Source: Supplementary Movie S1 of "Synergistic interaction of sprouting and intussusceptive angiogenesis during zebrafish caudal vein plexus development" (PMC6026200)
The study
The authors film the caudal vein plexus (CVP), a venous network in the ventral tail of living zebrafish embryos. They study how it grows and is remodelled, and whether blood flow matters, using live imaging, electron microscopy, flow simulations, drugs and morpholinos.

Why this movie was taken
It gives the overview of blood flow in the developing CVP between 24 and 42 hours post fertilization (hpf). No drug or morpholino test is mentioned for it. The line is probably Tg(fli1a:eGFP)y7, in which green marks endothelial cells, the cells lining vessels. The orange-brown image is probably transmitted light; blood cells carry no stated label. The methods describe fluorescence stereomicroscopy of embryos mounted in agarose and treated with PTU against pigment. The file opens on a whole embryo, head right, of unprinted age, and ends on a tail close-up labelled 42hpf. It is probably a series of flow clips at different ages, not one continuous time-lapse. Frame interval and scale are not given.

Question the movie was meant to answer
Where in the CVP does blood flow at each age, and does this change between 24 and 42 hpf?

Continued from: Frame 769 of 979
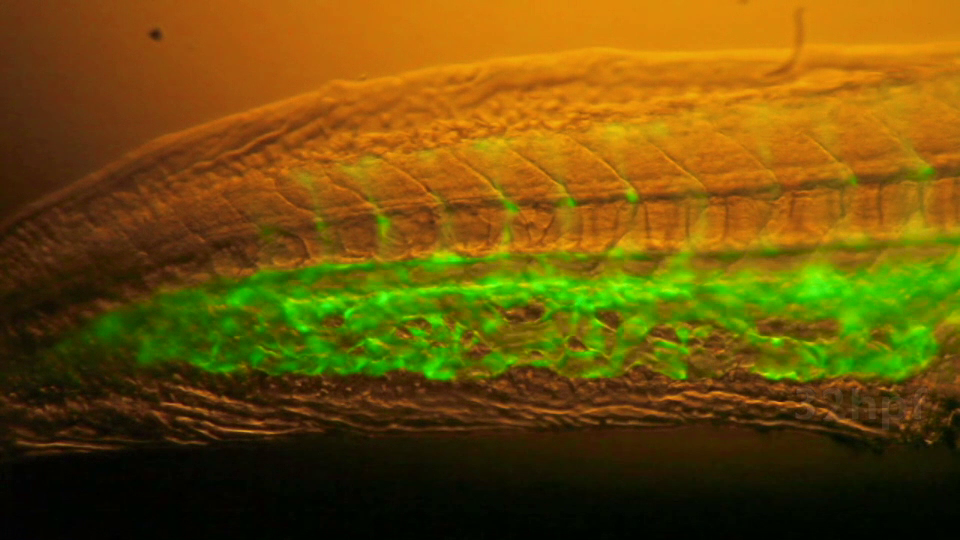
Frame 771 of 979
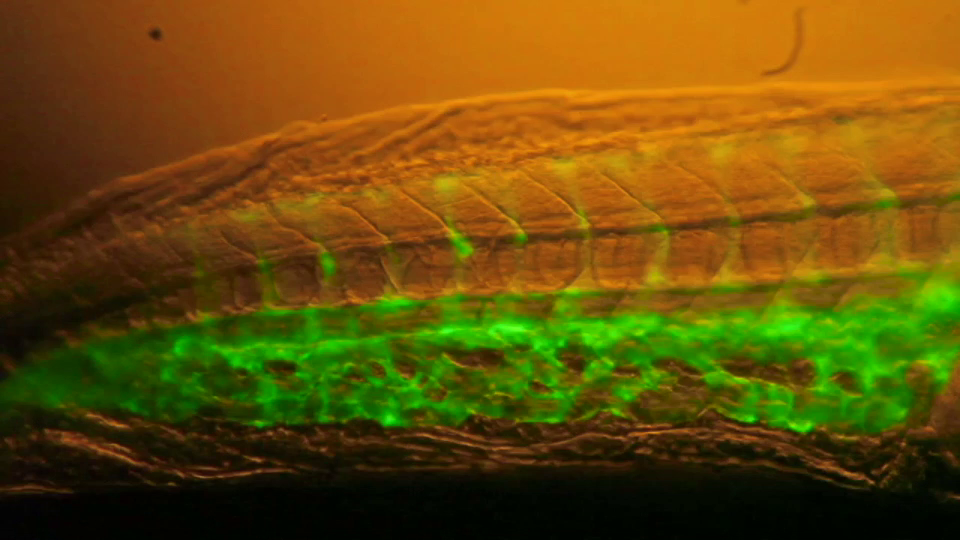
The plexus keeps its basic plan of a bright band below the aorta and a ventral mesh with tissue islands, but this is a cut to another clip with no age shown yet, so any difference between the two was not filmed. The spacing and brightness of the intersegmental vessels, and several of the islands beneath the band, resemble those at 32 hpf. This may therefore be the same embryo, repositioned, and some islands may have persisted between clips.

A long gap near the yolk extension, with a rounder one beside it, lies about where a long island lay at 32 hpf. It is probably the same kind of structure, and its slightly greater length could come from growth, tilt or focus. At 32 hpf blood ran on both sides of such an island, toward the posterior cardinal vein. The aortic lumen remains a stripe above the bright band. With one view of this clip, blood movement cannot be judged, so neither preferred flow nor pruning is shown.

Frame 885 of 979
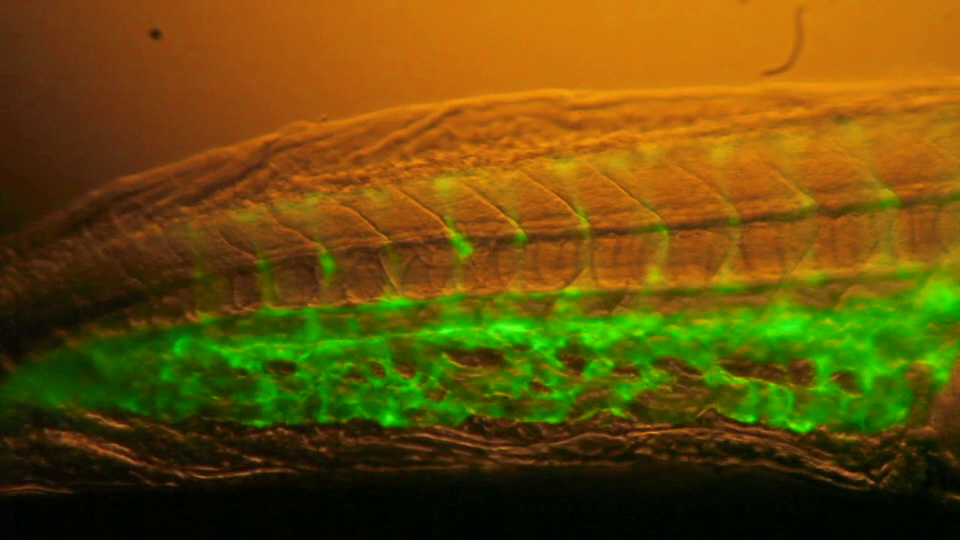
At 36 hpf, as the caption now states, blood flow is shifting toward the ventral side of the plexus. The aorta still carries it tailward in surges, and the return passes through a chain of loops around islands. Moving blood occupies about two fifths of the bed's ventral half but only a fifth of its dorsal half, whereas at 32 hpf the halves were about equal. Near the yolk extension blood runs on both sides of the long island: the upper branch is clearly headward, and the broader lower branch streams along the ventral border before rising steeply to the posterior cardinal vein. Toward the tail the perfused channels are thinner and patchier, and the rearmost bed shows none.

The long gap and the rounder one beside it stay still while blood passes around them, so they are tissue islands, not packets of blood. The bright band under the aorta is also nearly still, which argues against a direct venous route there.

Uneven perfusion like this could favour widening of the ventral channels and loss of the dorsal ones, but the endothelium does not visibly rearrange during the clip.

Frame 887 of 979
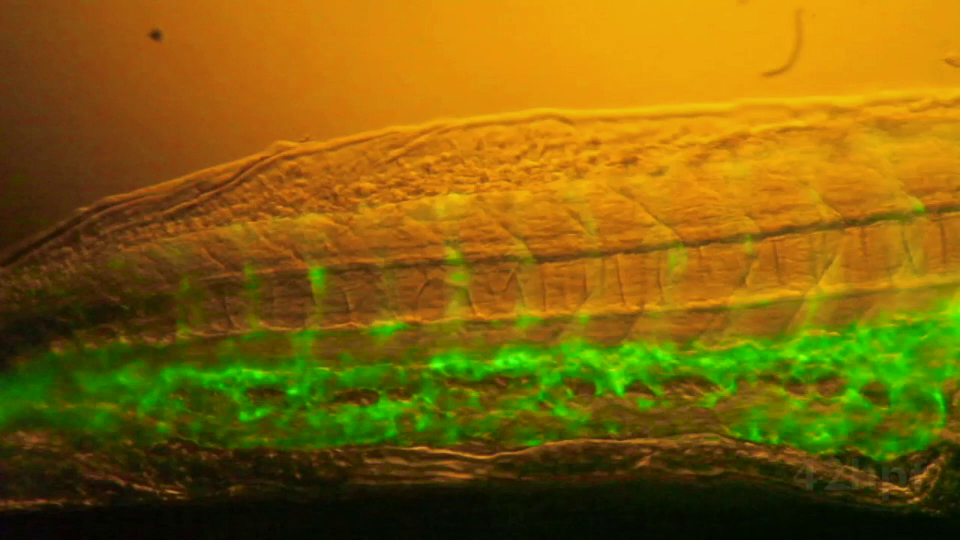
The plexus at 42 hpf, an age just appearing in the caption, seems to be sorting into lengthwise layers, but a cut separates it from the 36 hpf clip, so this remodelling was not filmed. Labelled endothelium is now concentrated in the bright band below the aorta, and the unlabelled islands lie mostly in a row just beneath it. Below them, a paler, weakly labelled zone reaches the ventral border. Joining of islands, or loss of the cross-channels between them, would separate the upper mesh from a ventral channel.

The pale zone is probably a wide lumen under flattened endothelium, since blood already favoured ventral channels at 36 hpf while the bright band carried little. Loss of endothelium or a change of focus could also make it pale. The single long island of 36 hpf is not clearly matched here, so its continued lengthening is not supported. The aortic lumen remains a distinct stripe above the band. One view of this clip cannot show which routes carry blood, nor whether flow drove the rearrangement.

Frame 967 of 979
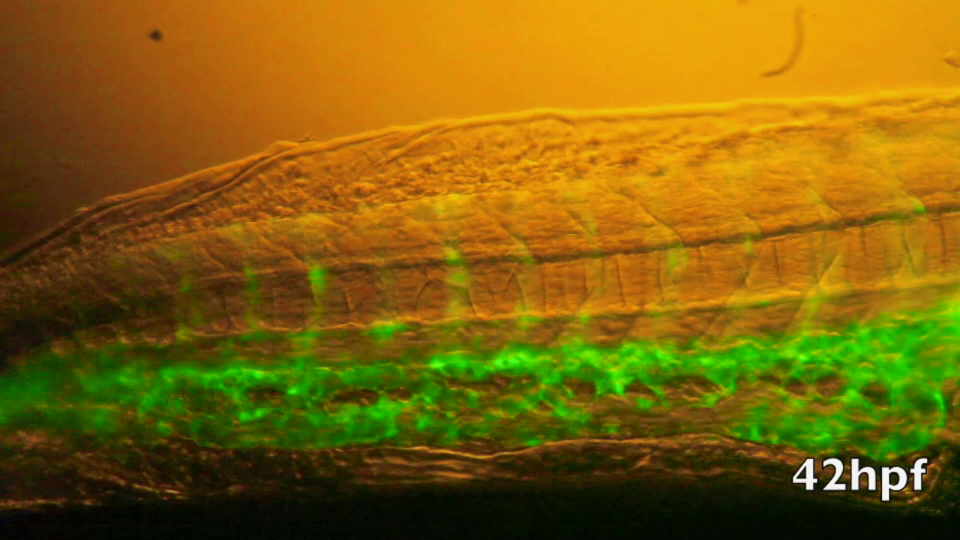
By 42 hpf the ventral channel has become the main return route. Blood runs tailward in the aorta to well beyond ten somites behind the yolk extension, then streams headward through the broad, pale zone along the ventral border and rises to the posterior cardinal vein. Moving blood fills almost two thirds of the bed's ventral half and about a quarter of its dorsal half, and nearly half of the bed overall. The pale zone is therefore a wide, perfused lumen, and not a region that has lost its vessel.

The islands beneath the bright band move far less than the stream below them, so they are probably tissue that separates it from the upper mesh. Thin threads of movement still pass among them, so some cross-channels remain open, while the bright band itself moves only weakly. Occasional single cells also travel in an intersegmental vessel and a short dorsal link to the next one, so these vessels have begun to carry cells.

The endothelium keeps its layout throughout these seconds. Across the ages sampled, one simple loop gives way to a branching return and then to a dominant ventral route; whether flow drove the change was not tested here.

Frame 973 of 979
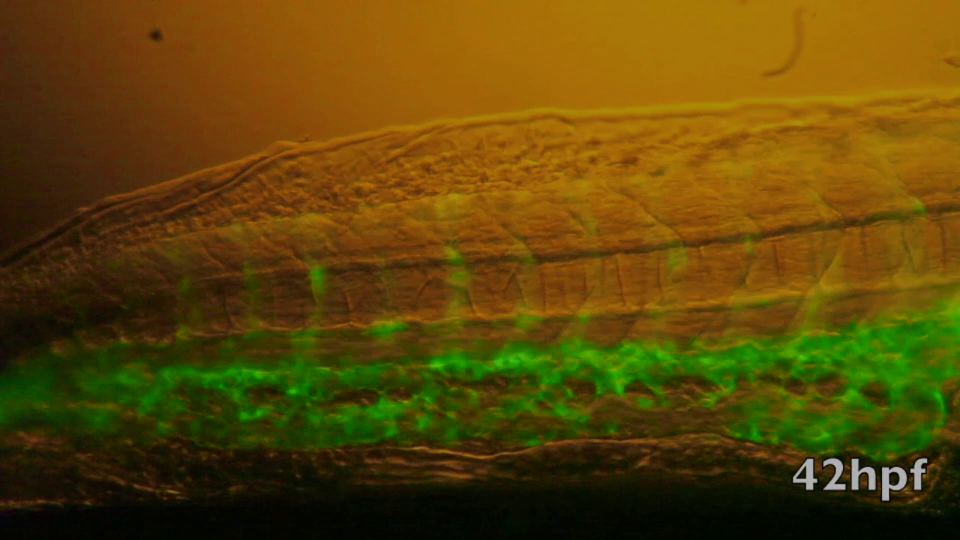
Blood keeps flowing at 42 hpf while the scene fades. The whole image dims together, caption included, so this is an editing fade and not a loss of endothelial signal or of circulation.

Allowing for the dimming, texture in the dorsal aorta and in the ventral zone continues to change about as strongly as before, several times more than in the muscle above. Both the supply and the main venous return are therefore still running. The bright band between them changes much less. The islands, ventral border, notochord cells and somite borders stay fixed, so the movement belongs to the blood and not to the tissue.

Blood thus passes down the aorta and mostly back through the ventral channel, with the upper mesh receiving a smaller share. Strong flow in one channel would be expected to help keep it open at the expense of slower neighbours, but no pruning happens within this short stretch.

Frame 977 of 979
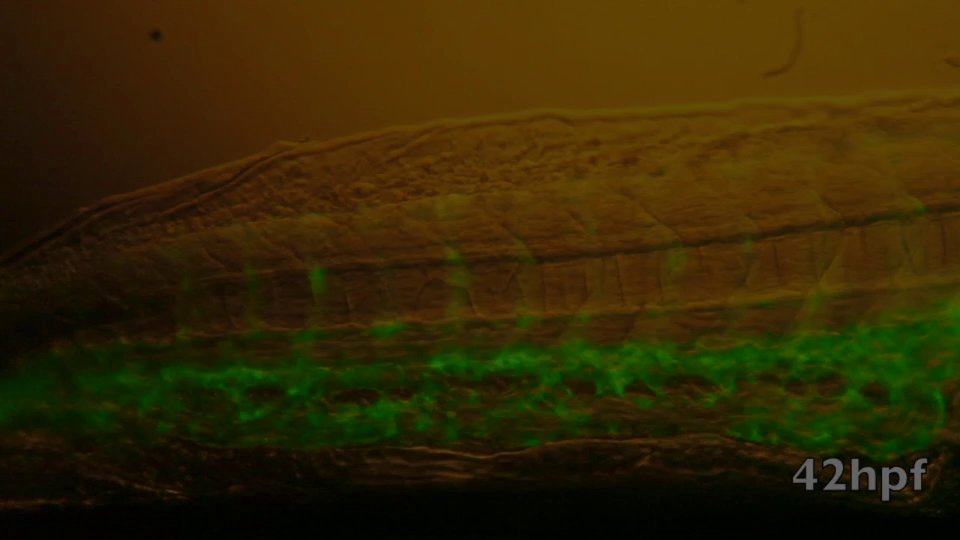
The 42 hpf circulation is still running as the clip fades out: the aorta and the ventral channel keep changing texture several times more than the muscle above, while endothelium and surrounding tissue dim together. The bright band and the islands beneath it keep their places, so neither vessels nor circulation are being lost.

The series therefore ends with blood following a different route from the one it began with. At 25 hpf a single hairpin joins the aorta to the caudal vein and leaves the ventral sprouts and rear tail unperfused. At 28 hpf the loop reaches farther back and winds through the new mesh. At 32 and 36 hpf parallel channels run around tissue islands, and by 42 hpf a broad ventral channel takes most of the return. These are separate stages, possibly in different embryos, and the movie does not test whether flow shaped the vessels or followed them.

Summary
The heart drives blood tailward through the dorsal aorta; it returns through the caudal vein and plexus to the posterior cardinal vein. The plexus is built by endothelial sprouts that leave the vein, fuse and enclose tissue islands, giving returning blood parallel paths.

The movie opens with a 48 hpf orientation clip (frames 1 to 323), in which the heart beats and blood runs down the aorta and back along the ventral edge of the plexus, while the middle of the mesh is nearly still. It then samples younger tails, possibly from different embryos. At 25 hpf ventral sprouts project below the vein, some bridged into loops. By 28 hpf they form a joined mesh. At 32 and 36 hpf channels run around clear tissue islands, including a long one near the yolk extension. By 42 hpf islands form a row below the bright band under the aorta, above a wide, weakly labelled ventral lumen. Endothelium holds its layout within each clip, so remodelling happened between clips and was not filmed. Short stretches of the 25, 36 and 42 hpf clips are replayed, so they sample less time than they seem to.

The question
The movie answers this: perfusion spreads tailward first, then ventrally. At 25 hpf (427 to 543) blood makes one hairpin, turning from aorta to vein about six somites behind the yolk extension; the ventral sprouts and rear bed carry no visible blood. At 28 hpf (545 to 669) the loop reaches about ten somites and winds through the mesh, with one side branch filling in bursts. At 32 hpf (671 to 769) blood splits around several islands. At 36 hpf (771 to 885) it favours the ventral side, and by 42 hpf (887 to 977) a broad ventral channel carries most of it. The share of the labelled bed with moving blood rises from about 13% through 16%, 28% and 30% to about 46%; in the ventral half it rises from about 4% to 64%. These shares depend on the detection limit and on one clip per age, but the order is robust. Flow is tailward in the aorta and headward in the main return wherever it could be measured. The bright band under the aorta is nearly still, so it is not a direct venous route. Plasma flow without cells would be missed.

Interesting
1. Ventral sprouts and the rear bed are built at 25 hpf before blood visibly enters them, although the vein above already flows. Sprouting may need little local flow, while making a network may need it: in embryos without a heartbeat the vessels look normal before circulation starts, but no network has formed by 48 hpf (PMC10706262). Confidence is moderate. Testing: image endothelium and gata1-labelled red cells continuously, and stop the heart at 25 or at 28 hpf.

2. Flow shifts from equal dorsal and ventral shares at 32 hpf to mostly ventral at 42 hpf, as the islands line up above the ventral channel. Loss of dorsal cross-channels, merging of islands, or pillars splitting a lumen could each do this. In other work the dorsal plexus segments and loses blood flow by 35 hpf as the ventral part takes over (PMC5378338). The shift is well supported, the mechanism unknown. Testing: track single islands and red cells from 28 to 42 hpf, and slow the heart partway through.

3. The weakly labelled ventral zone at 42 hpf streams with blood, so its endothelium is probably flattened around a wide lumen. Another movie of this study marks a thin pillar, captioned as appearing between 34 and 36 hpf, among streaming blood cells, so such a lumen could later be divided. Confidence is moderate. Testing: confocal stacks with nuclei and membranes labelled, measuring lumens and pillars over time.

